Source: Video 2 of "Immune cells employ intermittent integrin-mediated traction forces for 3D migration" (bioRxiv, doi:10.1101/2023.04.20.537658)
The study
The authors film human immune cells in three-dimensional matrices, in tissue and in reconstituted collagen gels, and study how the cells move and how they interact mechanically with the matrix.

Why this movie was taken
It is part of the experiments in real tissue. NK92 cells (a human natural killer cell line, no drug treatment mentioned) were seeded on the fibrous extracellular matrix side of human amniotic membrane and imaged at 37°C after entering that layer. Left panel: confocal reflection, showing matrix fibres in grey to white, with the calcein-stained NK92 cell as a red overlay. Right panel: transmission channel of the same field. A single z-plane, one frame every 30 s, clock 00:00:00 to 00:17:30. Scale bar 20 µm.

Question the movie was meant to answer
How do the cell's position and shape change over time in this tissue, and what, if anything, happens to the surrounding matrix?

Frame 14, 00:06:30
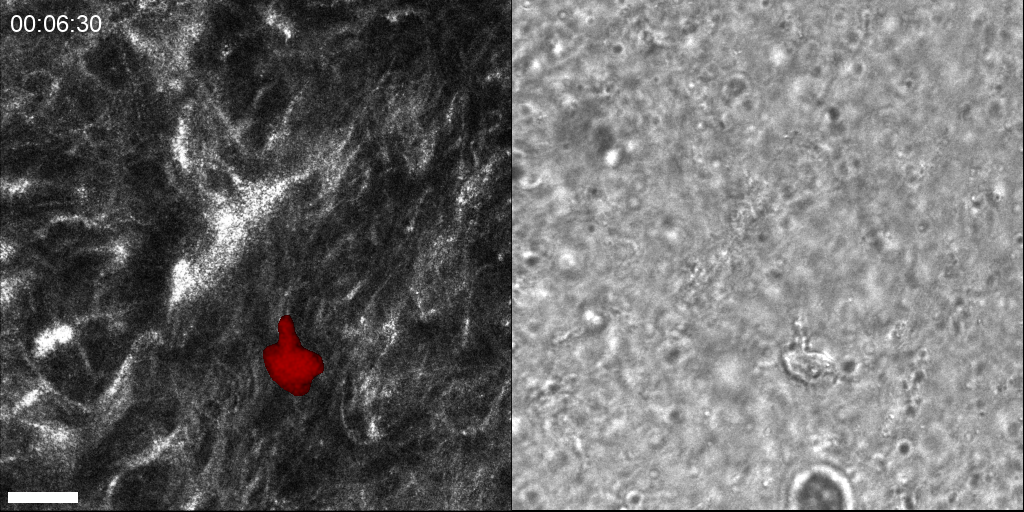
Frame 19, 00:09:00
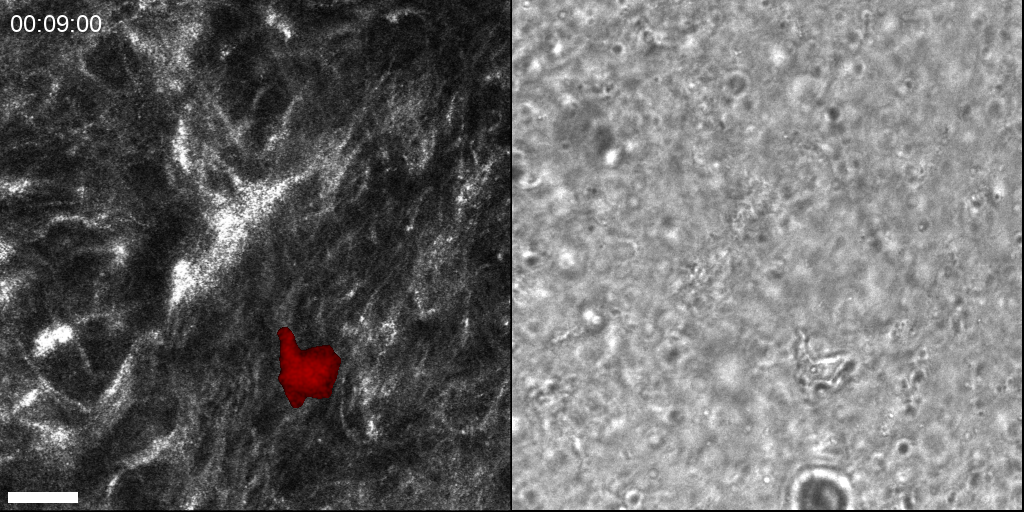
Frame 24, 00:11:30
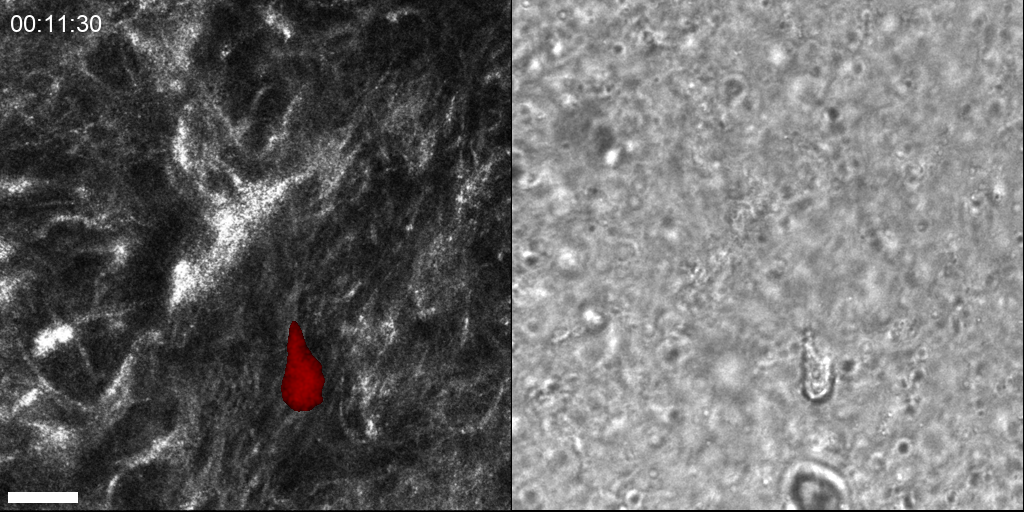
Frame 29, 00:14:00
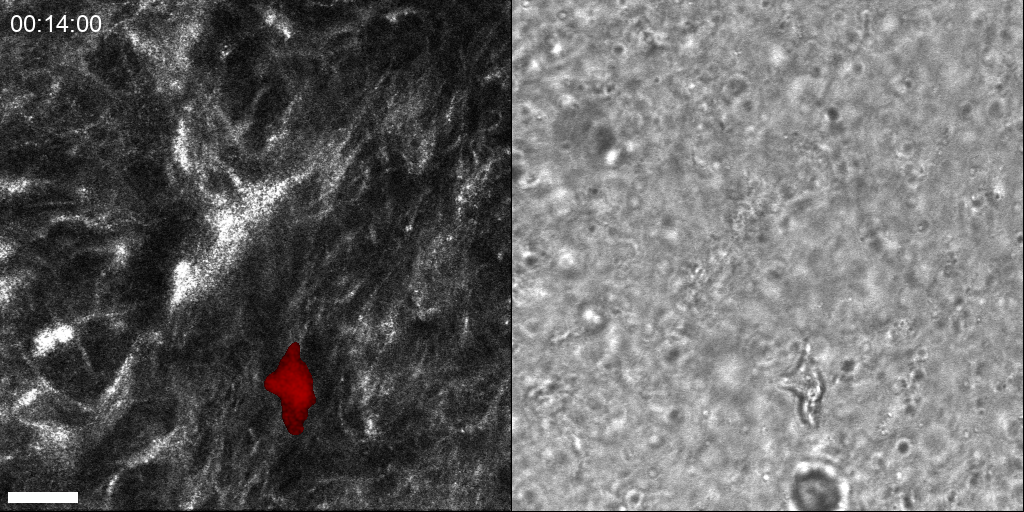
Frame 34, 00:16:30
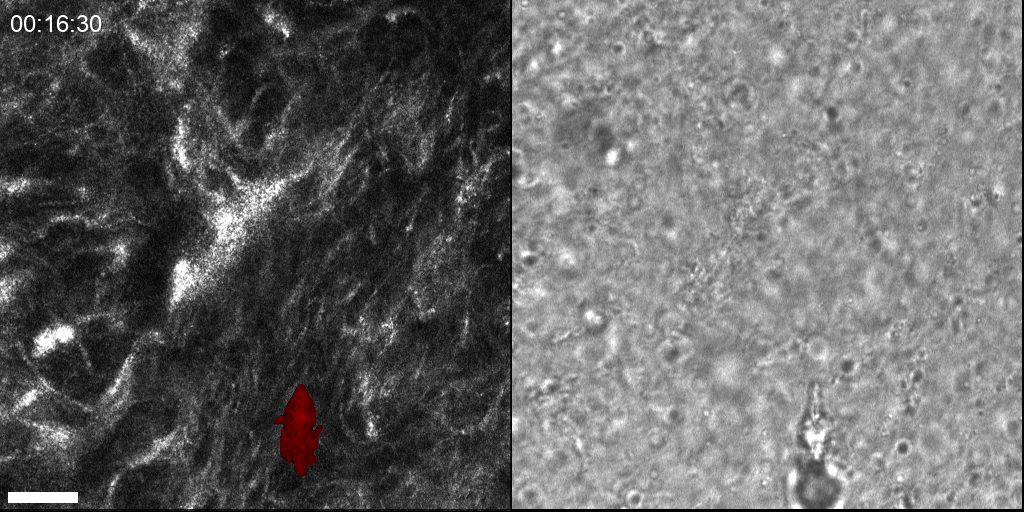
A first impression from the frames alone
Pull, squeeze, release, run: the matrix is drawn in from both ends of the NK92 cell, then recoils as the cell narrows and breaks free. Seen and noted: from about 05:30 to 14:30 fibres ahead move back toward the cell (about 2 µm in all) and the dense bundle behind moves forward (about 1 µm). The body is narrowest at 14:30. Between 15:00 and 16:00 both sides move outward while the cell jumps forward and widens. Established: amoeboid lymphocytes are usually described as weakly adherent and able to move with little traction. Inference: this cell acts as a contractile dipole that stores strain in native tissue and releases it on passing a tight gap. Pushing by the front alone would not move the bundle rearward.

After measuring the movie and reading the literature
Killer cell pulls tissue fibres, then they recoil
In one filmed human natural killer cell in amniotic tissue, fibres in front and behind are drawn inward for about nine minutes and spring back within a minute as the narrowed cell jumps forward, a sequence the source paper already reports.

The causal half of this finding cannot be tested here. There is no drug, nuclear label, stack or fast sampling for this cell, so stored energy, a tight gap and recoil-driven propulsion remain inference.

What is seen is one clear event in one NK92 cell. From about 05:00-05:30 fibres ahead move back toward the cell by up to 1.9 µm and the dense bundle behind moves forward by about 0.6 µm. Between 15:00 and 16:00 both reverse: 0 of 8 patches ahead and only 16 of 67 behind still move inward. Before this, fixed-box changes over one minute stay within about 0.19 µm; here they reach 0.40 behind and 0.57 ahead, with drift near 0.1 µm. The cell is narrowest at 14:30-15:00 and takes its largest step, 4.5 µm, at 15:00-15:30.

A contractile burst explains this best. In late build-up the displacements point at the cell better than at almost any other place (0.2% of centres do as well). A second object, an unstained round body in front that the first reader did not mention, fits worse in every window. But the fit is weaker elsewhere. Over the whole build-up 12.6% of centres do as well, release is centred behind the cell near its earlier tail, and the left side does not recoil. A neat dipole is therefore too simple. The 'run' is one jump that decays in two minutes, and only 2 of the 7 fast steps fall in the recoil; most precede the burst.

Video 1 repeats the sequence, with the fastest steps at 10.5-11.0 µm/min. Video 3 does not, and shows outward movement without speed-up. So the count is 2 of 3 tissue movies, which says nothing about how common it is.

The source paper already reports it: pulling toward the cell centre, reduced width attributed to a narrow pore, then higher speed, citing Videos 1-3 and plotted in Fig. 1f-i from Video 1 flipped vertically. In collagen, speed correlates with contractility at a lag of about 2 min in 52 cells, while ROCK inhibitor and blebbistatin lower the motile fraction more than speed, which argues against recoil as a general engine. Slingshot migration in mesenchymal cells and post-pore acceleration in tumour cells are the nearest results elsewhere. What remains open is small: both tissue jumps end against an unstained rounded body, possibly by chance.

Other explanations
1. Drift or focus change: 3%. Opposite signs and quiet far patches are against it; a small drift step does fall at 32->33.
2. Unstained body in front pushing fibres at the cell: 6% as sole cause, perhaps 25% as contributor. For: its upper edge advances and fibres above it move up. Against: it scores lower than the cell as centre in every window, fibres to its right move left, and the bundle far behind moves forward.
3. Front pushing alone: <3%. It predicts outward motion ahead during build-up; the opposite was measured.
4. Out-of-plane motion: 15% as contributor. Red signal falls from about 110 to 88 late, so part of the narrowing could be a changed section, though the transmitted outline is narrow too.
5. Nuclear recoil after a pore drives the jump: possible, untestable without a nuclear label.

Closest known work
Nearest is the source preprint 10.1101/2023.04.20.537658 (opened): same cell line, tissue, movie and sequence. Left as new: only the measurement for this movie, and that release is not centred on the cell.
PMC6414652 (opened), slingshot migration: fibres pulled toward the body, trailing edge fails, matrix recoils, cell translocates, with recoil emanating from the former trailing edge, as the release centre here suggests. Differs: mesenchymal cells, synthetic fibres.
PMC6627020 (opened): HT1080 cells accelerate after pore passage with nuclear recoil. Differs: energy attributed to the nucleus, tumour cells.
PMC4909212 and PMC3316584: search abstracts only, cancer-cell traction.

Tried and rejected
Sink-point fit and best-centre map gave scattered centres, off the cell in most frames; I first set these aside as biased by texture and the frame edge, but the grid null confirms that only late build-up is centred on the cell. Patches just behind the tail and just ahead after frame 33 lose correlation and were not used. Drift as cause: rejected. Fig. 1 as a plot of this movie: rejected, it is Video 1. Release as a general cause of fast steps: not supported (2 of 7 fast steps here). In Video 1 the matrix behind is also pulled while the cell moves at 3-5 µm/min (frames 11-16), so pulling does not require stalling. In Video 1 the field around the cell is not uniformly inward: the lower quadrant reads outward in most frames. Rear-before-front release: unresolved here, hinted in Video 1.

